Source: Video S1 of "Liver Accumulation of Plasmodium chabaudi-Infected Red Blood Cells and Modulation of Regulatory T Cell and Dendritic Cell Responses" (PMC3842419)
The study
The authors infect mice with the rodent malaria parasite Plasmodium chabaudi chabaudi AS, film the liver in living, anaesthetised animals, and study infected red blood cells and immune cells in that organ during infection.

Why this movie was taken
It shows infected red blood cells in the liver on day 7 of infection (label "INF d7"); other movies show day 21 and uninfected mice freshly injected with infected cells. The mouse is a B10.PL, infected by intraperitoneal injection. Red: parasites expressing mCherry, marking infected red blood cells. Green: FITC-dextran, injected into the blood just before imaging to show the blood vessels. One liver lobe was surgically exposed and imaged on a spinning disk confocal microscope (20X objective; the methods give 7 to 10 z-planes, 2 µm apart). Single panel, 86 frames; the printed clock runs from 0.00 to 44.20 min, so about 31 s per frame if evenly spaced. Each grid square is 20 × 20 µm.

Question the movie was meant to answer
Where are the infected red blood cells relative to the liver blood vessels, and how do they and the blood flow behave over time?

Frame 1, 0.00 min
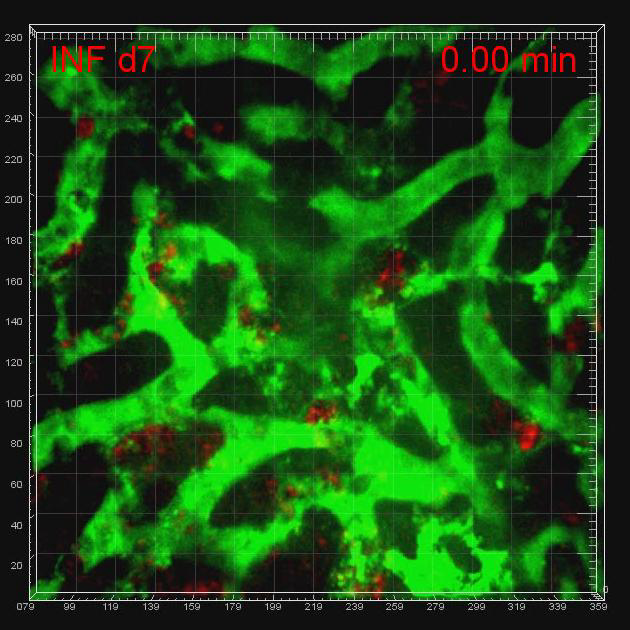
The liver is a meshwork of sinusoids, low-pressure capillaries that thread between plates of hepatocytes. Their fenestrated endothelium lets plasma reach the hepatocytes but normally holds red cells in the lumen, where resident macrophages (Kupffer cells) capture damaged or parasitised ones. *P. chabaudi* multiplies inside red cells, and from other work its mature stages are known to leave the circulation and lodge in organs including the liver. The movie tests whether infected cells travel with the blood, stick to vessel walls or sit elsewhere, and whether flow persists around them.

At day 7, FITC-dextran fills a branching, connected sinusoidal network, so plasma reaches much of this tissue; the unlabelled islands between branches are probably hepatocyte plates. Dextran is patchy and granular in places, perhaps from uneven perfusion or uptake by macrophages and endothelium. Parasite mCherry is unevenly distributed: small spots and clumps lie along sinusoid margins and branch points, too large in places to be single red cells. Some signal also lies in dextran-poor areas, notably a broad patch in one island at lower left. That could mean parasite material outside vessels, inside phagocytes, or in poorly perfused sinusoids; tissue autofluorescence and overlapping depths could also contribute. One frame cannot show flow or adhesion; spots that persist in place would suggest retention.

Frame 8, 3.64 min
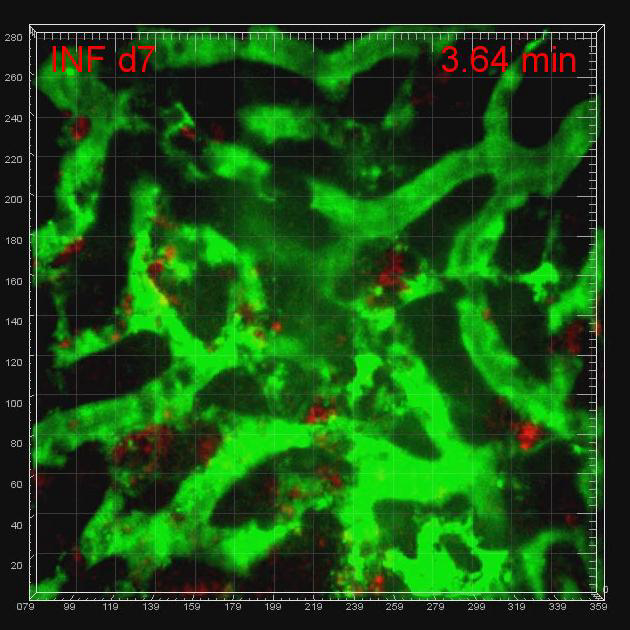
Most of the parasite material here is being held in place rather than carried by the blood. The main mCherry clumps, at sinusoid branch points, along vessel margins and in the dextran-poor island at lower left, keep their positions for 3.64 min with only small internal changes. Blood normally crosses a field this size within seconds, so this persistence supports retention, whether by adhesion to endothelium, capture in phagocytes or trapping in poorly perfused segments. It also makes freely circulating cells an unlikely source. With about 31 s between frames, fast-moving infected cells could be missed.

The sinusoids stay filled with dextran, but their contents change. By 2.08 min a rounded, dextran-excluding body about 10 µm across has appeared in the sinusoid beside the elongated hepatocyte island at left, and it is still near there at 3.64 min. It lacks obvious mCherry and is large for a mouse red cell, so it is probably a slowed or arrested leukocyte. Dextran around it becomes patchier, perhaps because blood cells are slowing there; flow itself is not resolved.

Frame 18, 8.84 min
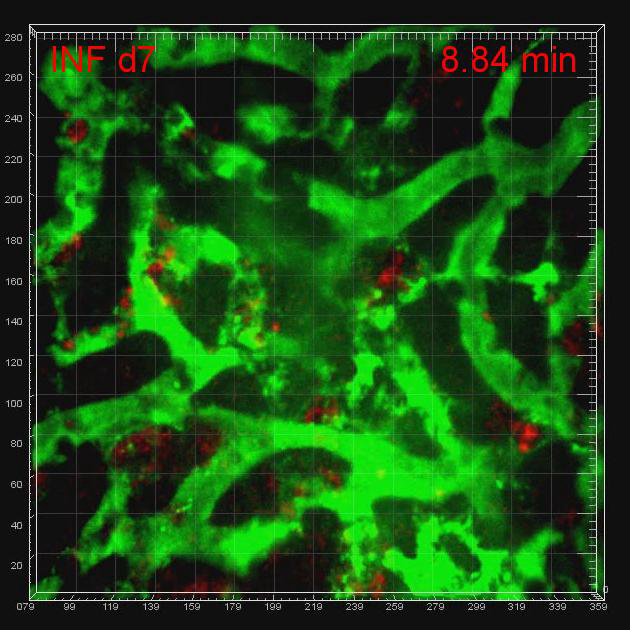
Most parasite material stays lodged, but one piece shifts slowly along a vessel wall. The main mCherry clumps at branch points and in the dextran-poor island hold their places through 8.84 min. By contrast, an mCherry spot first seen at 4.16 min on the outer margin of the left branch beside the small round hepatocyte island moves about 9 µm along that wall by 7.80 min, then stops. The lumen pinches beside it and reopens as it passes. That pace, 2 to 3 µm per minute, is far too slow for free blood flow and probably means a crawling cell carrying parasite, or an infected cell nudged along the wall.

A bright mCherry body about 7 µm across appears beside the arched island at 4.68 min and is gone by 5.20 min, probably a single infected cell pausing before being carried on.

The dextran-excluding body beside the elongated island persists, more drawn out against the sinusoid margin, which strengthens the guess of an adherent leukocyte. Dextran still fills the vessel around it.

Plasma filling drops in the right branch beside the small round island, which goes from well filled to granular by about 7.3 min. Cells packing the lumen or reduced perfusion could cause this; a small focus shift is also possible.

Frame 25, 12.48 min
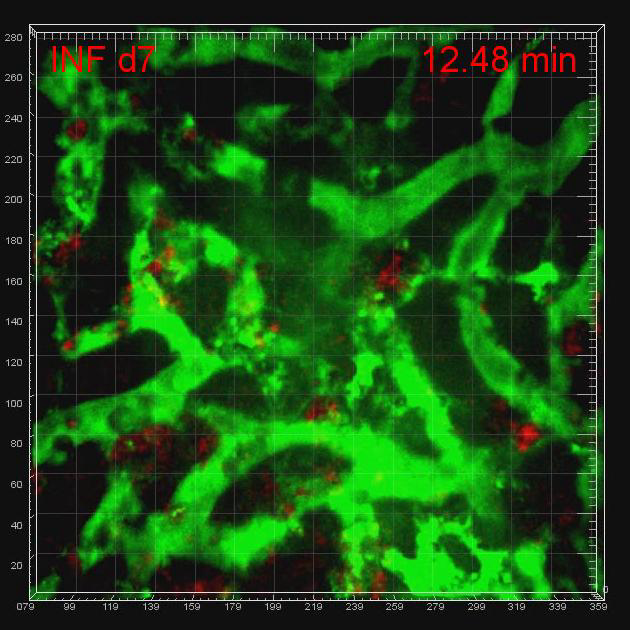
Plasma filling is now shifting between neighbouring sinusoids while the parasite material stays lodged. The branch on the right side of the small round hepatocyte island, depleted earlier, begins refilling by about 11.4 min and its middle part is well filled at 12.48 min, although its lower end is thinning. Its loss was therefore reversible, and with the surrounding mCherry spots unmoved, the earlier focus-shift explanation is less likely.

The dextran-excluding body beside the elongated island, still rounded at 9.88 min, is gone by 12.48 min and dextran fills its place. A stay of roughly ten minutes followed by clearance fits a leukocyte that adhered and then left, or crawled out of the imaged depth.

Meanwhile, the far-left sinusoid below the round mCherry body loses plasma from about 9.9 min. Dextran then outlines dark gaps and persists along the margins, and the segment beyond, next to another mCherry clump, turns granular. Unlabelled red cells or leukocytes are probably packing this lumen.

Such intermittent perfusion could reflect temporary cell plugs or pressure changes between connected branches. The retained parasite material may add resistance, but that is a guess: the clumps hold still through both filling and emptying.

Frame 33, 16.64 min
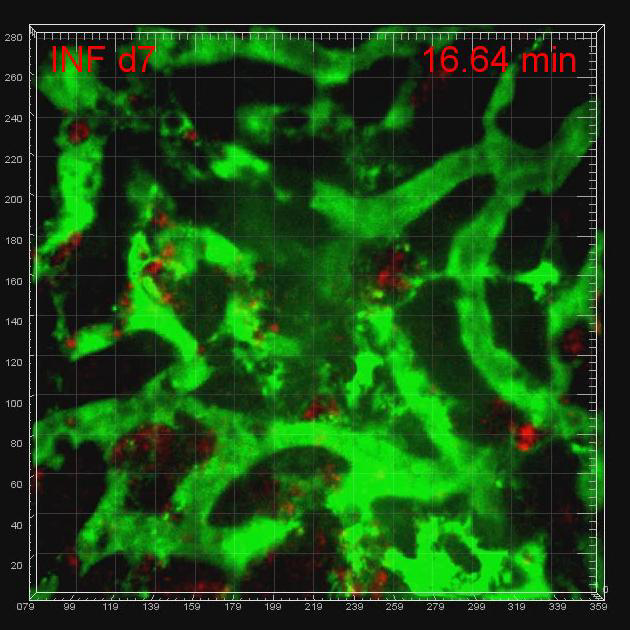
Blood keeps redistributing among the sinusoids while parasite material stays lodged. The far-left sinusoid, granular and hollow until about 15 min, refills between 15.08 and 16.64 min, as far as the mCherry clump at its lower end. Neither that clump nor the round mCherry body at its upper end moves, so these deposits do not permanently block plasma, and a change in flow or release of packed blood cells is the likelier cause. The curved sinusoid along the right-hand hepatocyte island also fills out by about 14.5 min.

The opposite happens around the small round island: its right branch loses plasma at both ends. Its lower link to the shared junction is lost from about 13 to 14 min, and its upper end shortens by 14 to 15 min, so the recent refill is left as an isolated pocket. The left branch's junction with the sinusoid below thins by 16.64 min.

Within that left branch, a slender body with a dark outline and dextran-bright interior becomes distinct beside retained mCherry from about 13 to 14 min and stays. It may be a phagocyte that has taken up dextran, but no marker confirms this.

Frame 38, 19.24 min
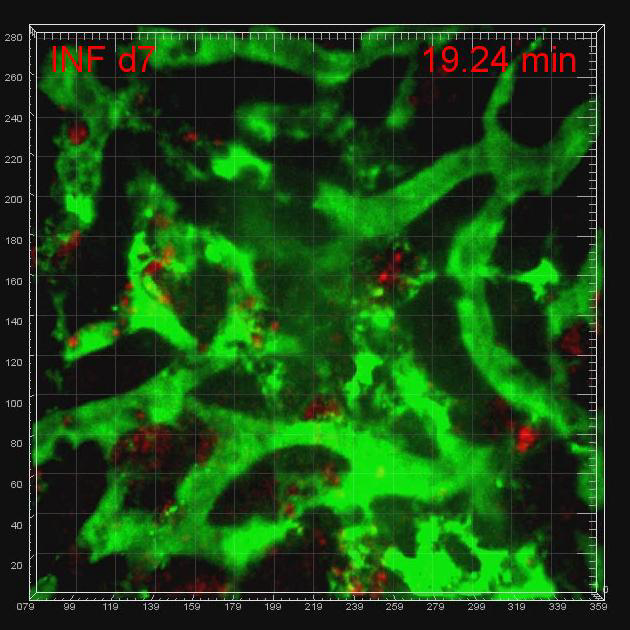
Plasma is switching routes around the small round hepatocyte island while the parasite material stays lodged. The left branch's junction with the sinusoid below, thinned at 16.64 min, refills at 17.16 to 17.68 min. It then narrows from 18.20 min and is nearly cut off by 19.24 min. Over the same period the right branch refills, and by 19.24 min it has the clearer link to that sinusoid. Such reciprocal filling fits blood cells plugging one route while plasma takes another, though direction and speed of flow are unresolved.

The far-left sinusoid empties again from about 17.68 min, leaving dark gaps, probably packed unlabelled blood cells, and a short plasma pocket at its lower end. A side branch at its top fills as it empties, another hint of rerouting. The oblique sinusoid below the central mCherry clump also becomes granular in its upper part.

The mCherry deposits beside these vessels hold still through the repeated cycles, so their presence alone cannot explain when a branch opens or closes.

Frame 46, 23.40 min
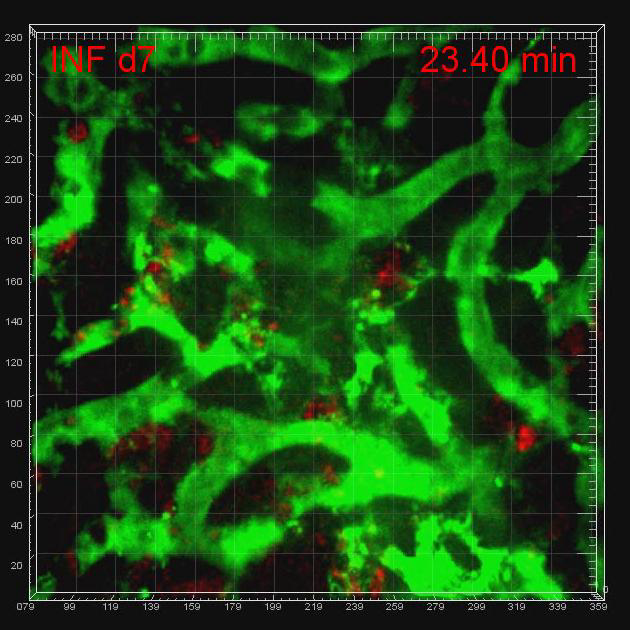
Plasma routes keep switching around parasite material that mostly stays lodged, but one mCherry body now moves. A body about 5 µm across, sitting since the start at the tapering end of the side limb above the elongated hepatocyte island, shifts about 5 µm into the limb's plasma between 20.80 and 23.40 min. At roughly 2 µm per minute this is not free blood flow; a crawling phagocyte carrying parasite, or a loosened infected cell pushed by shifting plasma, could do it.

The far-left sinusoid refills from its lower end, beside the mCherry clump, by 21.32 min. Its upper part still holds dark gaps at 21.84 min but is well filled by 22.88 min. As it clears, the vessel at its top turns hollow, with rounded dark gaps. A column of unlabelled blood cells may have shifted upward, though no cell was tracked.

Around the small round island, the two branches fill at their shared lower junction, but their link to the sinusoid below thins at 20.80 min and is largely interrupted from 21.32 min. The right branch then loses plasma midway, and the upper left branch shrinks by 23.40 min.

The slender dextran-bright body stays as surrounding plasma recedes, favouring dextran held by a cell, perhaps a phagocyte. Its neighbouring mCherry deposits also remain.

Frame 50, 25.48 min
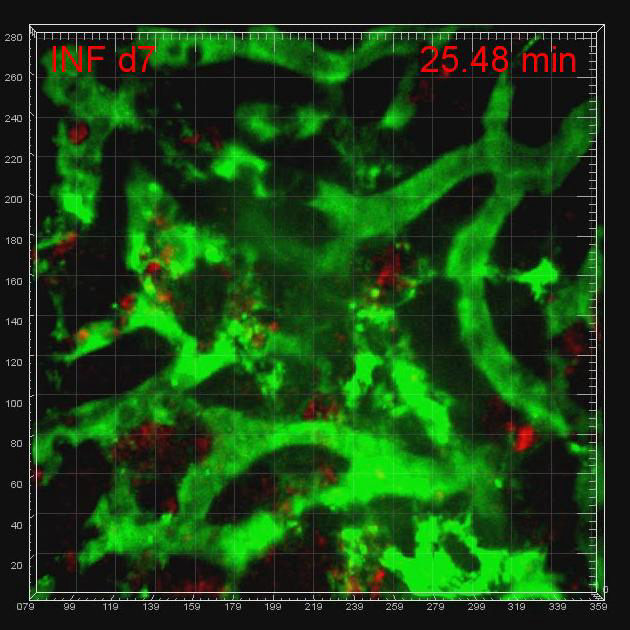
Plasma filling reverses again in the same sinusoids while most parasite material stays lodged. The far-left sinusoid, well filled at 23.40 min, thins in its upper part by 24.44 min and then loses plasma at its lower end. By 25.48 min dextran there is reduced to granules and a thin streak beside the unmoved mCherry clump. Meanwhile the hollow vessel at its top refills. This mirrors the last exchange and fits unlabelled blood cells shifting back and forth as local pressures change, though no cell was tracked.

Below the small round hepatocyte island, the link to the sinusoid beneath is open at 23.92 to 24.44 min, narrows at 24.96 min and is nearly cut off by 25.48 min, as that sinusoid becomes patchy. Above the island, plasma retreats from the right-hand segment while the upper left branch fills inside its wall.

The slender dextran-bright body and the mCherry beside it stay put, but other parasite material shifts. The body in the side limb above the elongated island advances another 2 µm or so and then settles within the plasma, and two spots on the left branch's outer margin draw together into one clump. Parasite-bearing cells there are probably still mobile over a few micrometres.

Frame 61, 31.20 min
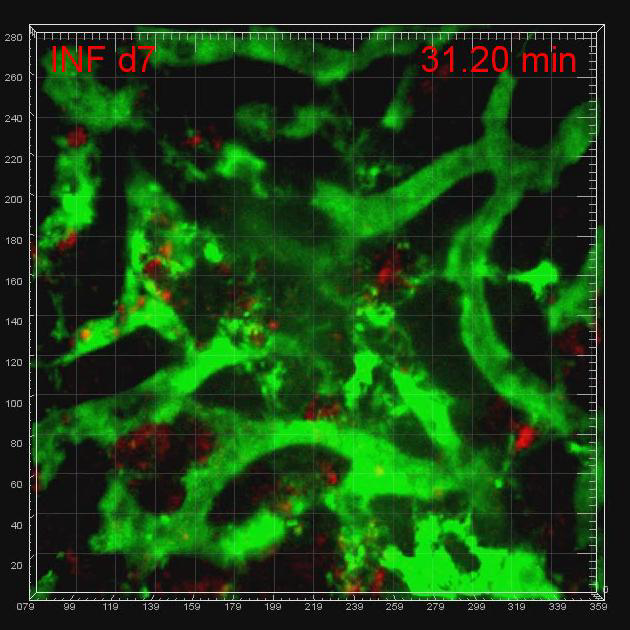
Parasite-bearing cells are now moving inside one sinusoid while most deposits stay lodged. In the left branch beside the small round hepatocyte island, mCherry that had sat on the outer margin splits. One spot stays near the wall and another moves about 8 µm into the lumen between 25.48 and 27.56 min, then stops, close to the slender dextran-bright body. A further spot rests against the opposite wall at about 28.6 to 29.6 min, then fades as a fainter one appears about 18 µm along, toward the lower junction; it may be the same cell. These shifts of a few micrometres per minute fit crawling, or cells freed and pushed along, rather than free flow.

Plasma reconnects below the island. The filled junction is largely separate from the sinusoid beneath at 26.52 min, but by 29.12 min a plasma-rich column reaches down into that dimmer vessel, and by 30.16 to 31.20 min the link is broad. The dimmer lumen probably holds more dextran-excluding blood cells. The left branch rejoins the junction by about 29 min, then thins as the fainter spot arrives.

The far-left sinusoid refills down to its unmoved mCherry clump by about 27 min and thins again there from about 29.6 min; by 31.20 min plasma is missing around the round mCherry body at its top.

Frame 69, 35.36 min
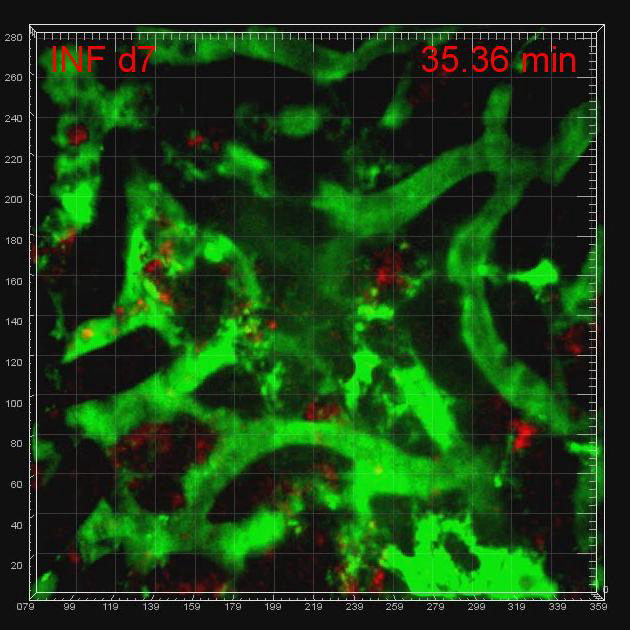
A parasite-bearing cell is probably helping to narrow one sinusoid while unlabelled cells stall in another. In the left branch beside the small round island, the mCherry spots that moved inward now lie in a dark, elongated body about 12 µm long across the plasma, clearest at 32.24 to 34.32 min. Several mCherry inclusions in one dextran-excluding body suggest a phagocyte holding parasites, though no marker confirms it. A second mCherry spot sits in that branch's lower link until about 34.8 min while the link's plasma falls to roughly half or less. The match in place and time suggests a partial cell plug.

In the sinusoid below the elongated island, dextran-excluding gaps roughly 6 to 10 µm wide appear, clearest at 32.76 to 33.28 min. They lack clear mCherry and may be leukocytes or small red-cell clusters. The elongated one clears by 34.84 min. The far end loses plasma from 33.80 min and still ends bluntly at 35.36 min, although the part beside the junction has refilled.

The limb along the mCherry-rich, dextran-poor island also empties without moving that patch. Plasma returns around the round mCherry body in the far-left sinusoid and, by 35.36 min, to the right branch beside the small round island, again fitting rerouting.

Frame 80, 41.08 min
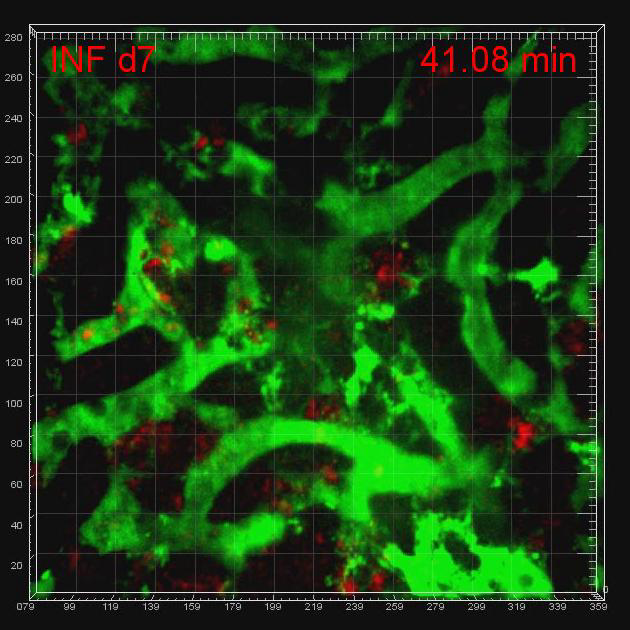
A parasite-bearing cell lets go and lodges again while other cells keep plugging and releasing sinusoids. In the left branch of the small round island, the innermost mCherry spot, still since about 27.6 min, moves about 13 µm toward the lower junction between 39.52 and 40.56 min and then stops in the branch's lower link. That link, regained by about 39 to 40 min, narrows again as the spot arrives. This step is faster than the earlier shifts, so the cell was perhaps released and carried briefly by flow before catching.

The route below the elongated island reopens: it ends bluntly until about 37.4 min and reaches the field edge from about 38.5 min. Its dextran is mottled with dark gaps, suggesting plasma passing among unlabelled blood cells. The cross-link to the sinusoid over the arched island loses plasma at its near end from about 39 min, while the arched sinusoid becomes slightly more dextran-rich.

The far-left sinusoid loses plasma again by 40 to 41 min, leaving granules and a bright remnant above its unmoved mCherry clump.

Interruptions now also appear in the long sinusoid along the right-hand island, at its upper junction and lower end. Sparse mCherry at these breaks suggests that switching does not require a large parasite deposit, although small or deeper ones could be missed.

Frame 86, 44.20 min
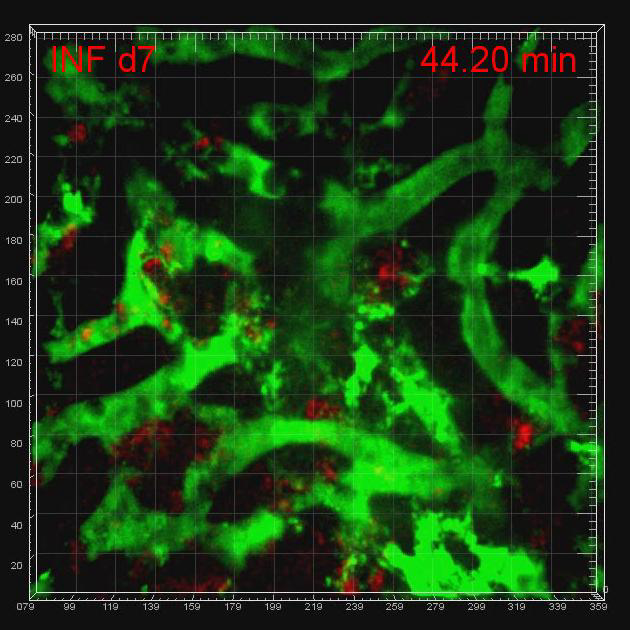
Blood is still being rerouted by what are probably transient cell plugs, while most parasite material stays lodged to the end. The long sinusoid along the right-hand island, interrupted at 41.08 min, regains its lower end from about 41.6 min and has a broad upper junction by 44.20 min, so those breaks were reversible. The neighbouring arm beyond that junction stays cut off.

Around the small round island, the mCherry spot that lodged in the left branch's lower link remains there, and that link is again nearly cut off. The right branch loses plasma midway by 43.16 min, leaving granules around mCherry spots that keep their places. The arched sinusoid dims and its left limb turns patchy from about 43 min, perhaps because cell-rich blood is entering, while the cross-link to its neighbour stays interrupted at its far end apart from brief partial filling. The far-left sinusoid stays depleted beside its clump.

Over 44 min, the large deposits persist through both filling and emptying, which supports retention in or beside sinusoids with intermittent perfusion. A few smaller mCherry bodies moved and stopped again, so retention is not always permanent. Slow movement favours carriage by phagocytes for some of them, but adhesion, phagocytic capture and material outside vessels remain unresolved.

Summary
Liver sinusoids carry blood between hepatocyte plates, and their walls and resident macrophages can hold infected red cells. On day 7, FITC-dextran shows plasma reaching a connected network, while parasite mCherry sits unevenly at branch points, along vessel margins and in dextran-poor tissue. The large deposits persist from 0.00 to 44.20 min, creeping no more than about 3 to 8 µm.

A few smaller mCherry bodies do move. One, about 7 µm across, appears only at 4.68 min, probably an infected cell pausing in transit. In the left branch of the small round hepatocyte island, a spot moves about 9 µm along the wall from 4.16 to 7.80 min. Another enters the lumen at 25.5 to 27.6 min, then moves about 13 µm at 39.5 to 40.6 min and lodges again. In the side limb above the elongated island, a body shifts about 7 µm at 20.8 to 25 min.

Around them, plasma filling keeps changing. The far-left sinusoid is depleted at 12.48 min, full at 23.40 min, partly filled at 31.20 min and depleted at 44.20 min. The branches beside the small round island open and narrow, sometimes reciprocally. Dextran-excluding bodies and dark gaps suggest that leukocytes or packed red cells plug sinusoids temporarily.

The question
The movie answers the question partly. Most detectable parasite material lies in or beside sinusoids and is retained: the round body and clump in the far-left sinusoid, the central clump and the deposit beside the right-hand island recur throughout. Some also lies in dextran-poor tissue, notably the lower-left island. A minority creeps or steps along vessels at a few to about 13 µm per minute, far slower than free flow. Plasma filling is intermittent in several branches and steadier in others.

The movie does not show whether material is adherent, phagocytosed or extravascular, because no endothelial or macrophage marker is present. Frames 31 s apart cannot measure flow and may miss fast infected cells. In the study's movie of an uninfected mouse freshly given infected cells, sinusoids also lost plasma, but loss followed by refilling was rarer (about 0.5% of vessel area against 3% here over 29 min). With one field each and stronger overall dimming there, this does not establish an effect of infection.

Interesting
1. Neighbouring sinusoids exchange plasma reversibly, including at sites with little mCherry. Transient plugs of leukocytes or red cells could do this. In the left branch's lower link, plasma falls while an mCherry body sits there and returns by 35.9 min, after it has gone, so parasite-bearing cells may act as plugs too. I am confident of the refilling, moderately so of the cause. Faster imaging with labelled leukocytes and red cells, in infected and uninfected mice, would test it.

2. Some parasite material is probably inside phagocytes. Mobile mCherry spots lie in a dextran-excluding body about 12 µm long, the round far-left body is about 9 µm across, large for a mouse red cell, and a slender dextran-bright body persists beside mCherry. In other work, nearly all F4/80-positive liver cells carried the parasite pigment hemozoin on day 7 of P. chabaudi infection (PMC9671901), while loss of the endothelial adhesion molecule ICAM-1 reduced parasites in the liver after the peak (PMC5415785), so capture and adhesion may both act. I have moderate confidence for the moving bodies and low confidence for the rest. Labelling Kupffer cells (F4/80), dendritic cells and endothelium in the same field would test it.

3. The bright, jagged dextran pool at lower right and the star-shaped body right of the long curved sinusoid largely keep their forms throughout, although the pool's edges change. They could be stagnant plasma, leakage or, for the smaller one, a dextran-loaded cell. Similar long-lasting bright pools appear in the uninfected and day 21 movies, so they need not result from day 7 infection. I am confident of the persistence but not the identity. Photobleaching would test exchange with flowing plasma, and an endothelial marker would test leakage.

